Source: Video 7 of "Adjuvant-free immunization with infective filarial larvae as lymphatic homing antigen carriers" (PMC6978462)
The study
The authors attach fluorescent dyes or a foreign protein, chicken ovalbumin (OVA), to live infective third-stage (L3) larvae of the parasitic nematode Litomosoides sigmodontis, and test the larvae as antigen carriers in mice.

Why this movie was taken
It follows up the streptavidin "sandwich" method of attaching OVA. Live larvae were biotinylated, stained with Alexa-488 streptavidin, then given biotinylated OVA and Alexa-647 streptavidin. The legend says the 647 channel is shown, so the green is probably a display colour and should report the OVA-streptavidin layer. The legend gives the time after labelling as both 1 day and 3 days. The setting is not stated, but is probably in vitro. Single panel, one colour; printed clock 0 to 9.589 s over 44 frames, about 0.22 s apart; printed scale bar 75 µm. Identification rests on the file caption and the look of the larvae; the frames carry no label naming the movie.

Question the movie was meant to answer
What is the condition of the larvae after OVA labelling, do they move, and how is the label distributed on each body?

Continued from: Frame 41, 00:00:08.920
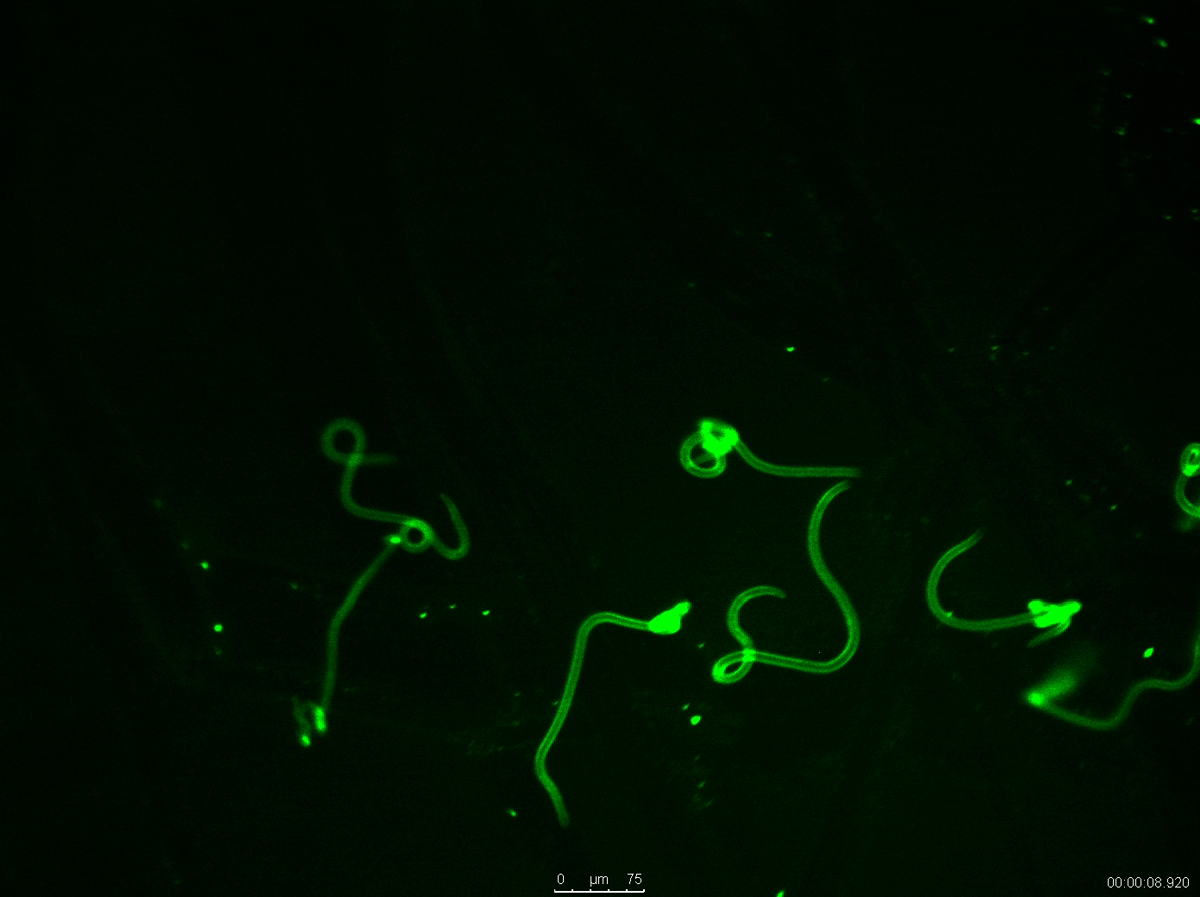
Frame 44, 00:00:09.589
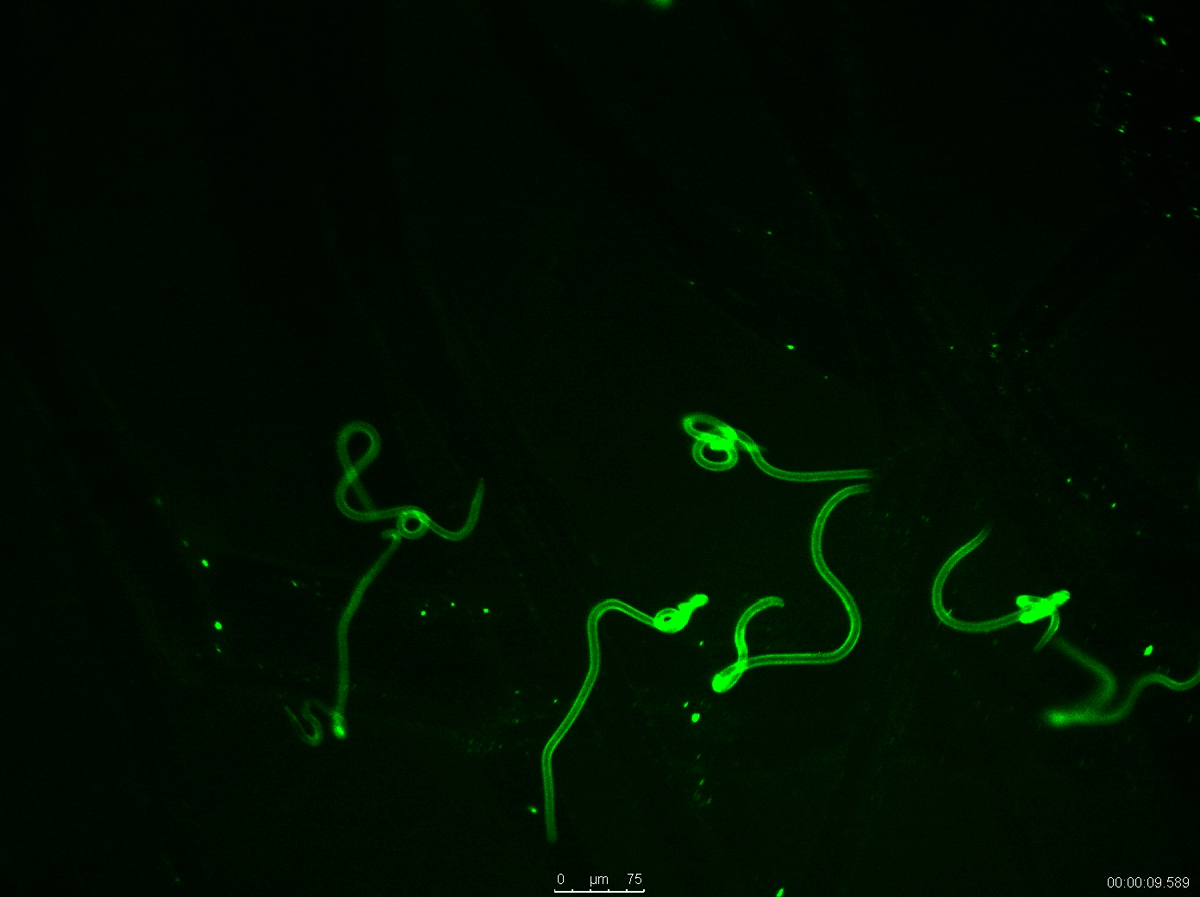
The larvae are still bending strongly as the recording ends, and most particles shift only about 1 to 3 µm. In the entangled pair, the partner's blurred arm lengthens, elbows, then lies back along its own trunk with its tip near the upper larva's wedge. Probably local muscle bends the arm while bringing it back toward the focal plane. Its pivot spot spreads into a softer bar, again favouring tilt and overlap over denser OVA. In the left pair, the upper larva swings one tip about 45 µm, crossing its body into a figure-eight, and opens its hook while the coil holds; its partner's forked clump unfolds into a hook.

The clump on the larva between the pairs opens to show a ring, as stacked coat would, but the upper larva's wedge stays unresolved. Through these 9.6 s, a surface OVA coat survives vigorous movement without visible peeling. If the legend's timing holds, label and motility last at least a day; infectivity is untested here.

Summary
Each infective larva is a pressurised, elastic tube bent by longitudinal muscle, here wearing a coat of OVA and streptavidin, presumably anchored through biotin on exposed surface proteins. At 0 s the larvae lie in open curves and coils; by 1.1 s several have changed shape independently. Between about 2.0 and 2.5 s larvae, resting particles and the faint fixed background shift together, so the field or whole preparation moved and that displacement is not locomotion. The central larva keeps one coil wound while it closes a teardrop and later swings its free arm outward (2.0–3.8 s), so one region probably holds tension while another shortens or relaxes. Fast events are completed within about 0.22 s, including an edge larva folding up near 2.6 s and a hairpin opening near 5.7 s. Coiling dominates at 7–8 s, part of the edge group is passing out of the field at 8.9 s, and bending is still strong at 9.6 s. The coat follows these shapes without visible peeling.

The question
The movie answers it partly. Motility is clear: larvae bend strongly throughout, for example at 1.1, 4.5, 6.2 and 9.6 s, and no body visibly ruptures. The legend mentions some non-motile, dying larvae, but every larva that can be followed here keeps changing posture, unlike a rigid, still larva in the companion Video 6. The label covers most of the visible body length and looks mainly superficial, because in-focus larvae show paired bright edges (0, 4.5 and 9.6 s); the legend likewise reports label on the cuticle but not the intestine. Much of its unevenness comes from overlap, tilt or defocus, as bright bars and clumps open into dimmer arms and rings (1.6, 3.1 and 7.1 s), though a few bright places remain unresolved. With no unlabelled larvae, no depth series and a legend giving both 1 and 3 days, the movie cannot show normal vigour, exclude internal OVA or fix how long the label lasts.

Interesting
First, one body region often holds a coil while its neighbour bends or relaxes, most clearly in the central larva. This could reflect regional motor control, though passive stiffness could help. I am confident of the pattern, less of the cause. Tracking curvature along identified head-to-tail axes, with and without a paralysing drug and in unlabelled larvae, would test it.

Second, larvae writhe vigorously but travel slowly. Relative to resting particles, the trackable bodies shift roughly 15 to 95 µm in 9.6 s, all toward the same side, and one free particle drifts that way steadily at about 27 µm/s. Weak flow may therefore carry them, while bending that moves an end 100 µm in 0.22 s is too fast for such flow. They may lack traction in fluid; in the mouse, L3 cross lymphatics and lung capillaries with a powerful musculature (PMC5438187). This is moderately sure. Longer tracking in still medium, gel and explanted tissue would compare them.

Third, one end of the simply folded larva stays bright at 0, 2.2 and 4.5 s, dims to about half near 6–7 s as the tip turns, and is bright again by 7.8 s. A reversible change argues for angle or focus rather than lost label. Denser OVA at a body opening is still possible; my confidence is low. Confocal stacks of immobilised larvae, with anatomical markers and a streptavidin-only control, would decide.

